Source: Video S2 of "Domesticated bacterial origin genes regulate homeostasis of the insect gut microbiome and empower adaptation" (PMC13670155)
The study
The authors examine genes in leafhoppers (rice-feeding insects) that resemble bacterial cholesterol-dependent cytolysins. They compare three of the proteins from Recilia dorsalis: RdCDC3, RdCDC6 and RdCDC9.

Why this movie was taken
It is a cell-free test using giant unilamellar vesicles (GUVs) made from synthetic lipids, with no cells present. Nine confocal panels: columns are the protein added (RdCDC3, RdCDC6, RdCDC9); rows are membrane cholesterol (0%, 10%, 20%). Magenta is FITC-dextran (10 kDa) in the surrounding solution, which cannot cross an intact membrane. Rhodamine-PE labels the vesicle membrane, shown in cyan (0%), green (10%) and, apparently, yellow (20%). Dark interiors contain little dextran. White boxes mark one position per panel; their purpose is not stated. Three frames were taken 30 s apart, protein was added during a 60 s pause between frames 3 and 4, then filming continued for 15 min. The printed clock (mm:ss) runs from -02:30 to 15:00. Scale bar 10 µm. The dose in the related figure is 400 nM; it is not stated for the 20% row.

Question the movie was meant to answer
Does adding each protein change the vesicles or the dextran signal inside them, and does this depend on membrane cholesterol?

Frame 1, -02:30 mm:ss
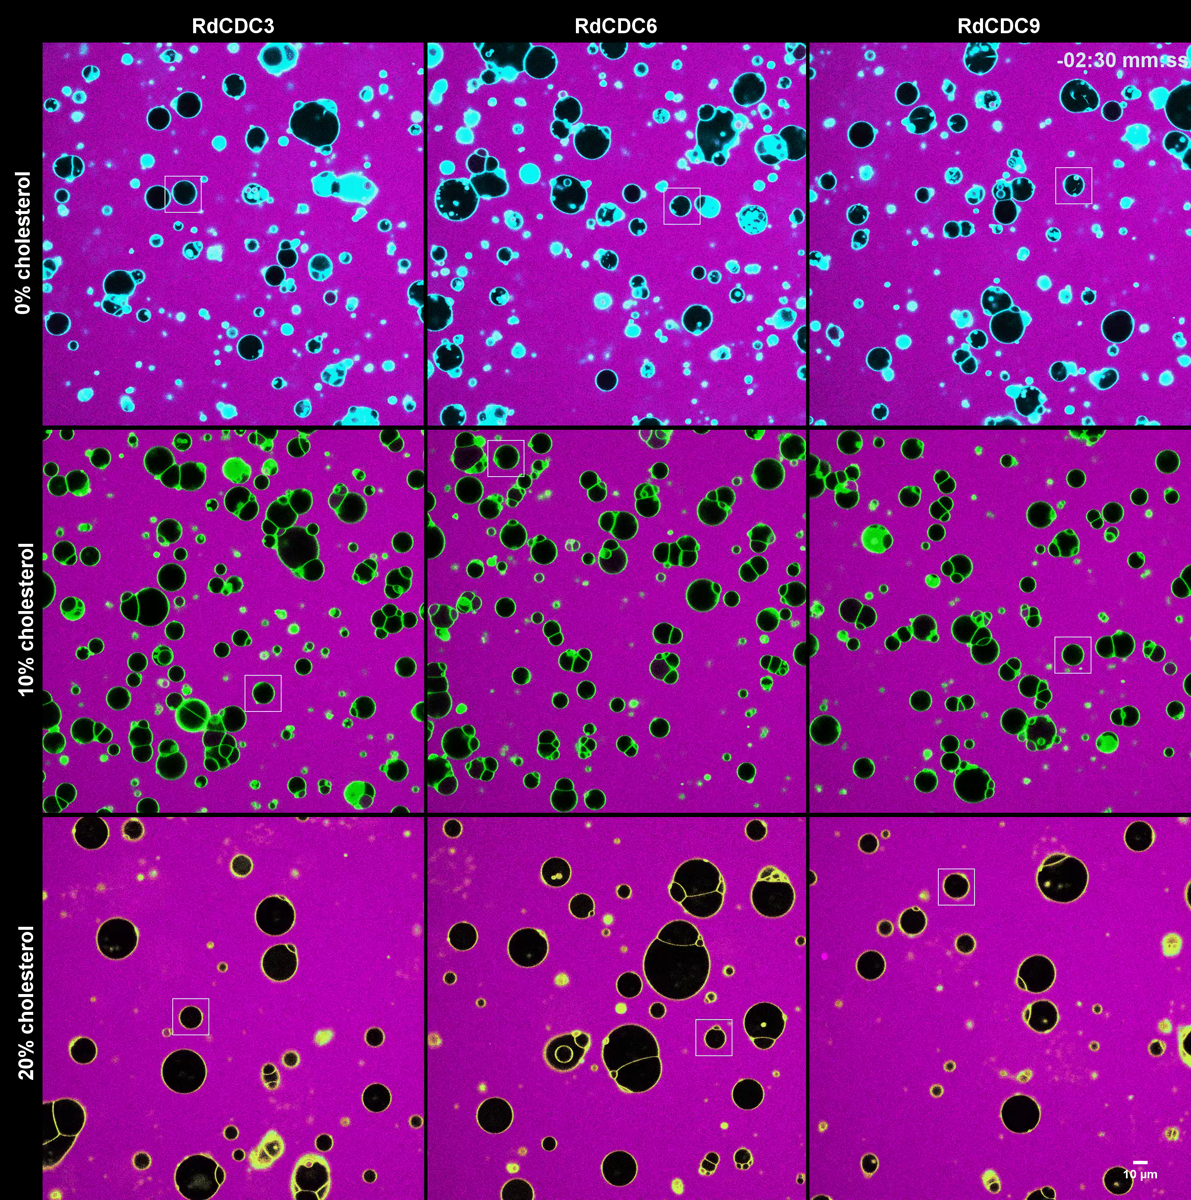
Each vesicle is a bare lipid bilayer around a water-filled lumen, so the only barrier between the 10 kDa dextran outside and the lumen is the membrane itself. In bacteria, cholesterol-dependent cytolysins are secreted as soluble monomers that dock on cholesterol-rich membrane, assemble into arcs or rings, and insert a β-barrel pore about 25–30 nm wide. A 10 kDa dextran coil, only about 5 nm across, would pass such a pore easily. The experiment asks whether three leafhopper relatives can do this without any cellular receptor or cofactor, and whether they need cholesterol. Pore formation should fill a lumen while its rhodamine-PE outline persists; bursting should remove the outline as well.

No protein is present yet, and the membranes are mostly sealed: nearly all clear lumens exclude dextran at all three cholesterol levels, so cholesterol is not required for this barrier. A few compartments in the 10% row already hold faint dextran, probably from imperfect sealing, and must be discounted later. Many vesicles adhere or contain internal partitions, so one compartment could fill while its neighbour stays closed. The 0% preparations contain more small, lipid-dense structures, probably multilamellar or aggregated, a difference that precedes any protein and makes clean single-walled vesicles the best reporters.

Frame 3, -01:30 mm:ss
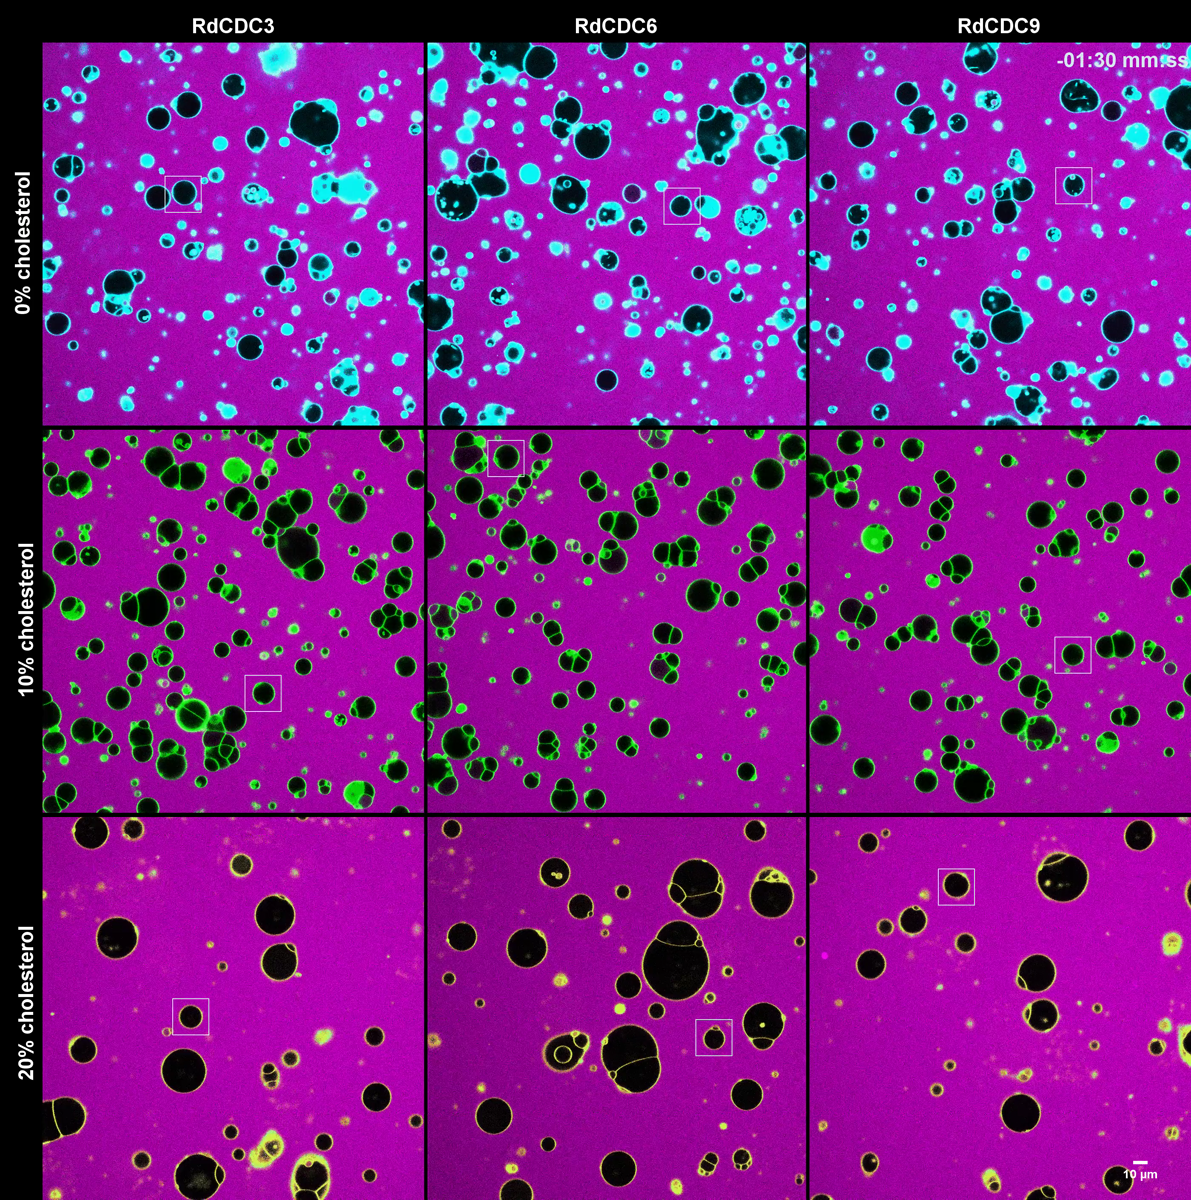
The membranes remain sealed, with one clear exception, through this last minute before protein is added. Clear lumens, including the boxed vesicles, still exclude dextran at all three cholesterol levels, with no wave of filling or bursting. Free dextran would cross a vesicle-sized space within seconds, so the bilayers, not slow mixing, keep it out. By a rough estimate, even one open 25–30 nm pore would let a 10 µm vesicle fill over several minutes. This short baseline therefore rules out extensive leakage, but not a slow or rare leak.

One isolated 0% vesicle in the RdCDC6 panel shows such a rare leak: its lumen climbs from about 6% to 28% of the outside dextran while its rhodamine-PE rim stays whole. Single vesicles can thus fail without any protein. The compartments that already held faint dextran in the 10% row show no clear further filling, which fits earlier imperfect sealing. Some vesicles shift, and a few small ones change in the optical section, so they are not firmly anchored. Stronger evidence for a protein effect would be many vesicles filling in place together, or many vanishing together.

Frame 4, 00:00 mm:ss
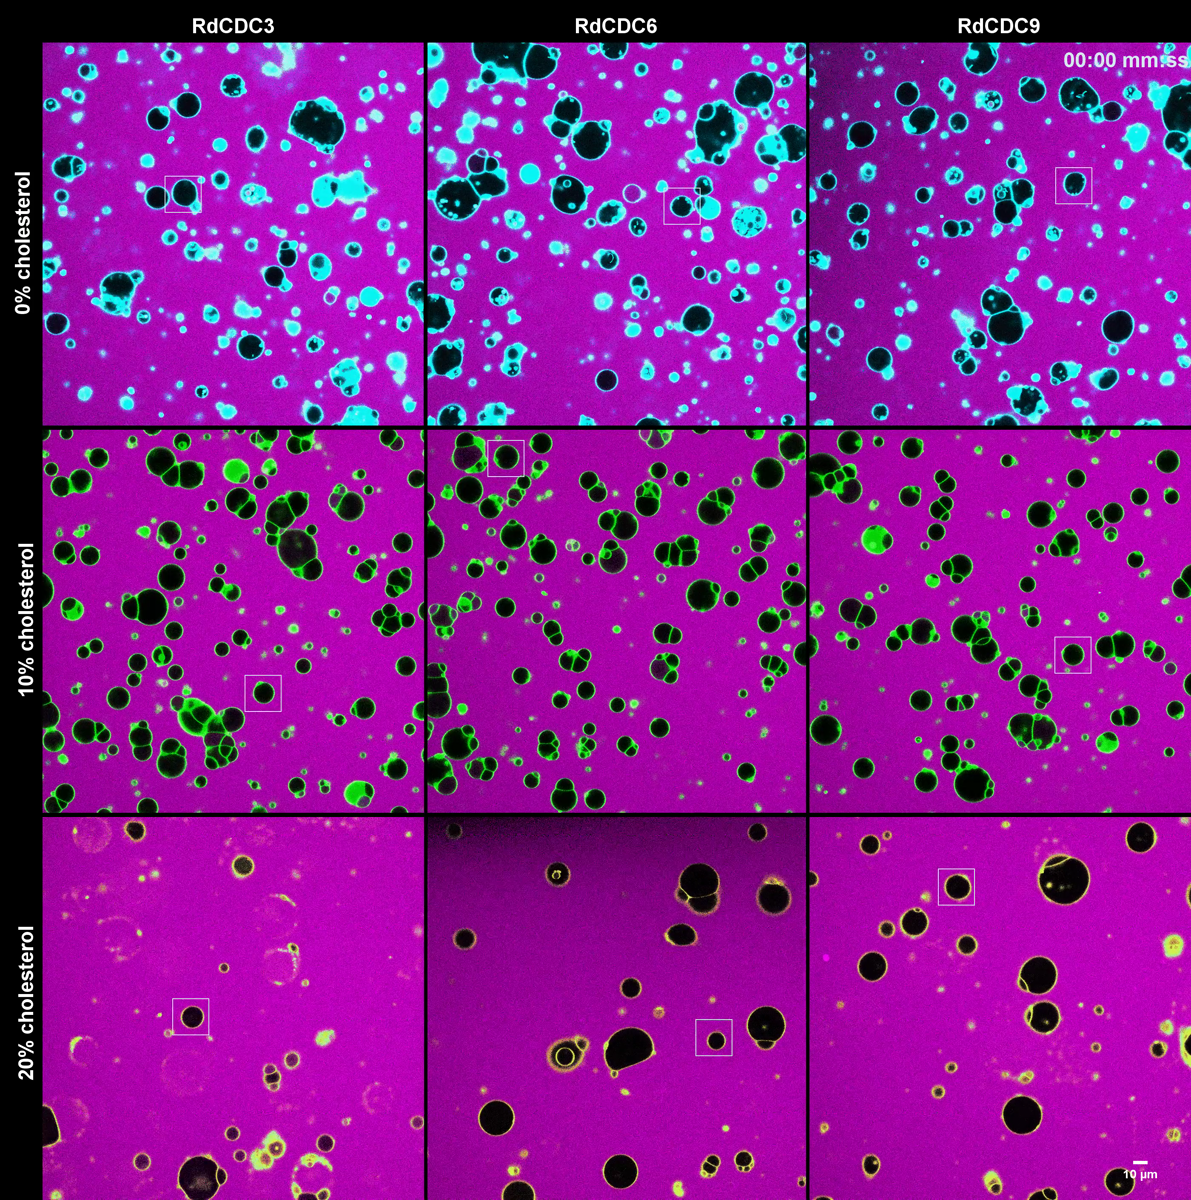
RdCDC3 and RdCDC6 appear to breach 20% cholesterol membranes within the 90 s spanning protein addition. With RdCDC3, most large vesicles now match the outside dextran in place, leaving only faint, broken rhodamine-PE rings. Such thinned ghosts suggest extensive lipid loss or collapse, more than a few pores in a stable membrane, so my earlier fill-or-burst distinction was too clean. With RdCDC6, several vesicles are gone, and two large partitioned vesicles have each lost one chamber while the partition survives as the flat wall of the other. That argues against simple drift.

RdCDC3's surviving vesicles are already leaking to different degrees: many small ones hold roughly 20–50% of the outside dextran inside intact rings, whereas the boxed vesicle and one of the largest hold only about 15%. Damage thus runs from slow leakage to wholesale loss, and size alone does not decide which. RdCDC9 vesicles at 20%, and most vesicles at 0% and 10%, stay sealed despite some rearrangement. The 0% vesicle that began leaking before protein is now about four-fifths full, so an isolated filling event need not be the protein's work. Part of RdCDC6's 20% panel is dim and out of focus, so small vesicles missing there may still be present.

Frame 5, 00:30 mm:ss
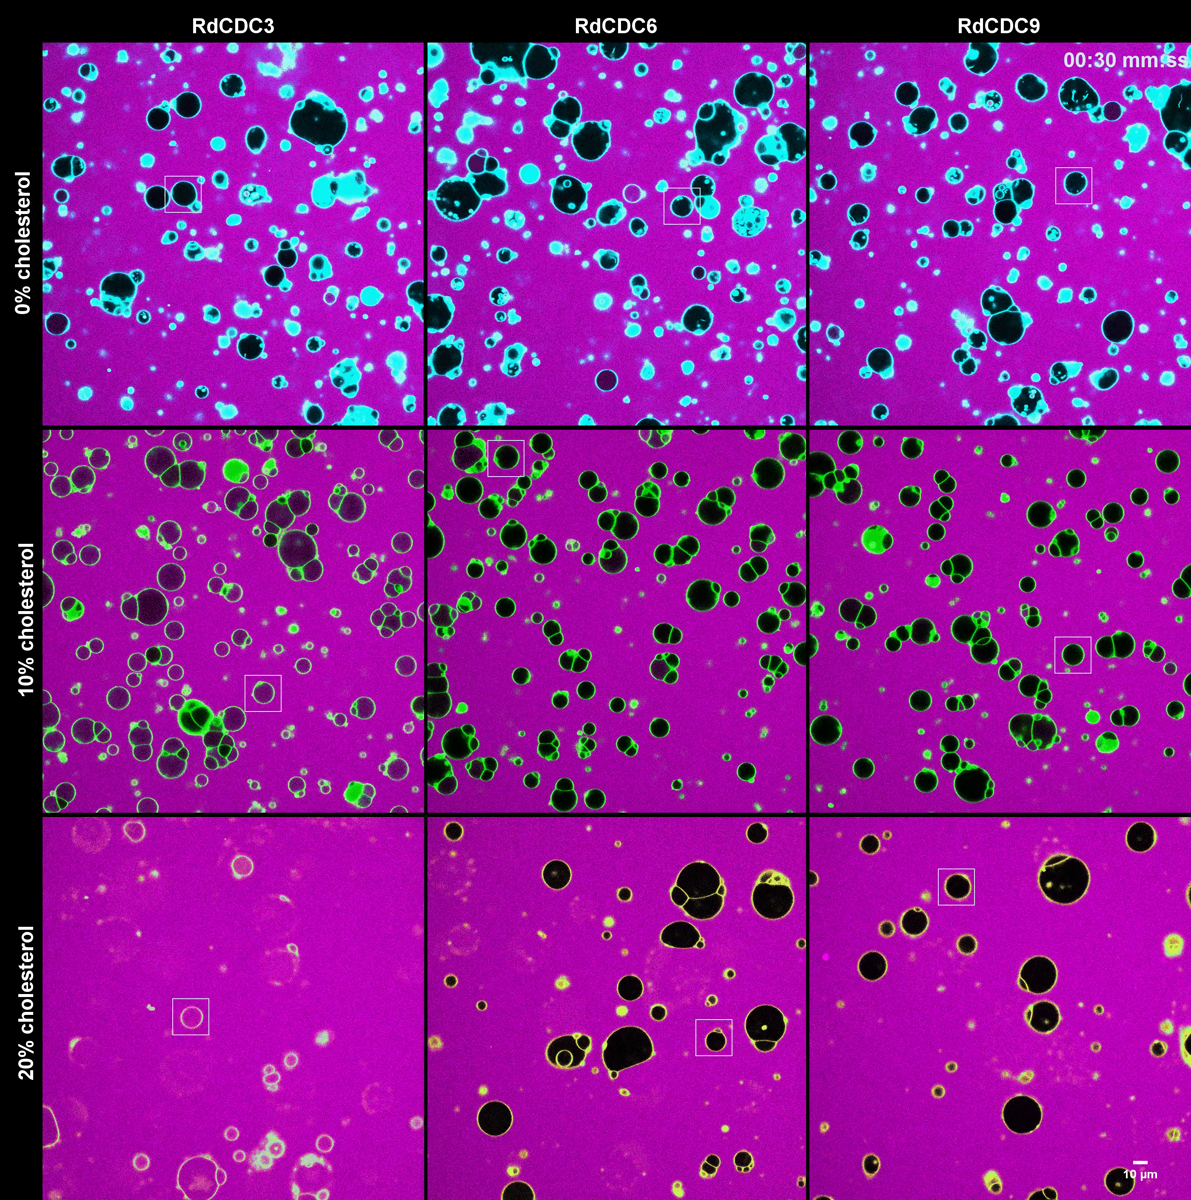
RdCDC3 is now permeabilising membranes at both 10% and 20% cholesterol. At 20%, the vesicles that had stayed intact, including the boxed one and one of the largest, have filled to about 90% or more of the outside dextran while keeping continuous rhodamine-PE rings. That is what pores in a surviving bilayer should do, and filling within 30 s suggests many pores per vesicle. At 10%, nearly the whole population is leaking together, typically to about 60%: small lumens almost match the outside, while large ones are still darker, as expected when influx scales with surface and the volume to fill is greater. Most 0% vesicles stay sealed, although two isolated ones with RdCDC3 are starting to take up dextran. RdCDC3 thus appears to need cholesterol for its population-wide action, and more of it probably speeds binding or assembly.

RdCDC6 acts more selectively: at 20%, two vesicles sealed at 00:00 have become faint ghosts in place, yet most others exclude dextran. Sharper focus brings several small vesicles back into view, so those had not been lost, but where large ones vanished it reveals only dim lipid residues, which supports rupture. RdCDC6 at 10% and RdCDC9 throughout show no clear response.

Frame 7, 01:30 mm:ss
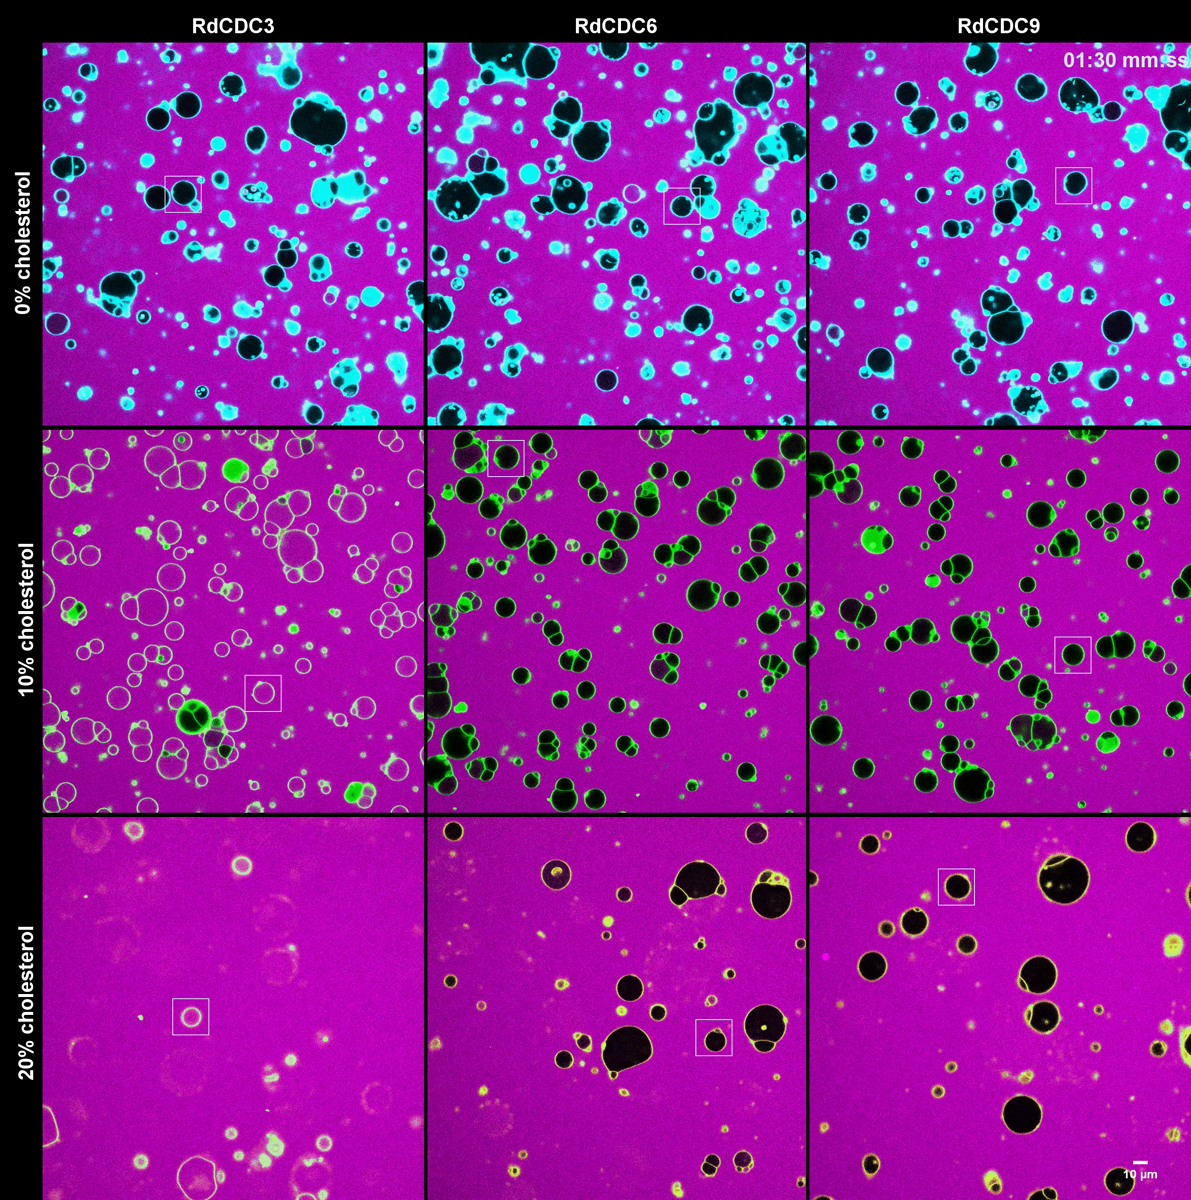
RdCDC3 has now equilibrated nearly every 10% cholesterol vesicle with the outside dextran, the largest finishing last. Their rhodamine-PE rings stay continuous, so the bilayers have been perforated rather than burst. One thick-walled, partitioned vesicle and a few compartments beside it still exclude dextran, probably because extra bilayers shield them. At 20%, small filled vesicles tighten and their rims thicken; the boxed ring has narrowed from about 16 to 13 µm, through lipid rearrangement or because it is rising out of the optical section.

RdCDC6 is both breaking 20% vesicles one by one and starting to perforate them. Within the first 30 s, several large vesicles lost their sealed outline, two leaving speckled ghosts. Another broke around an inner vesicle that stays dark, as expected if protein reaches only exposed membrane. A third lost one chamber later. These in-place losses weaken the refocusing explanation. Several small and medium rings are now about a third full with their rims intact, so RdCDC6 can also leak gradually, probably through fewer pores. The largest neighbours remain sealed. RdCDC6 at 10% and RdCDC9 show no clear response. At 0%, the two leaking vesicles in the RdCDC3 panel are nearly half full; the rest stay sealed.

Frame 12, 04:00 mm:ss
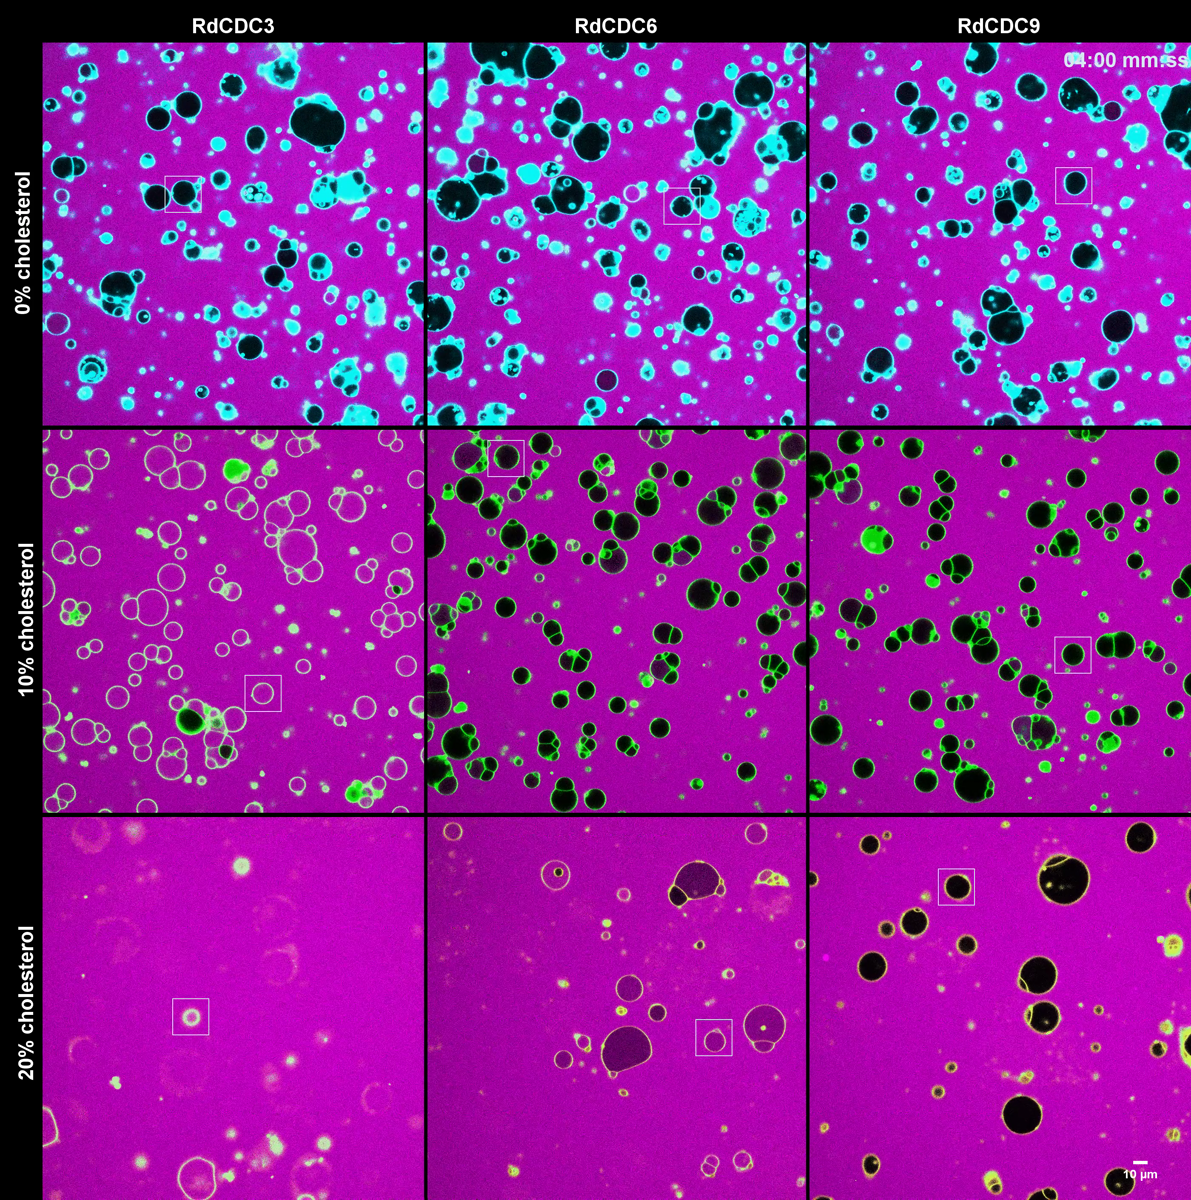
RdCDC6 is now mainly perforating 20% cholesterol membranes instead of destroying them. Onset varies: some smaller vesicles were about half full by 02:00, while most larger lumens were still below a quarter, then filled gradually with their rhodamine-PE rings intact. The boxed vesicle rises from about 20% of the outside dextran at 02:00 to 76% now, slowing as the gradient falls, while the largest have reached only about half, as surface-to-volume scaling predicts. The delay probably reflects slow binding or oligomer assembly. A few small compartments stay dark, including one inside a leaky ring. One vesicle did rupture abruptly by 02:00 while its lumen was still nearly empty, leaving its lipid-rich cap, so breakage does not require prior filling.

At 10% cholesterol, some RdCDC6 lumens, including the boxed one, have been slowly gaining dextran since about 03:00, suggesting weak activity, while most stay sealed. With RdCDC3, the shielded 10% vesicle has lost one chamber but keeps another dark, and small 20% rings shrink toward lipid spots, through collapse or defocus. RdCDC9 shows no clear response. At 0%, the two leaking RdCDC3 vesicles are over two-thirds full with intact rims; nearly all their neighbours stay dark.

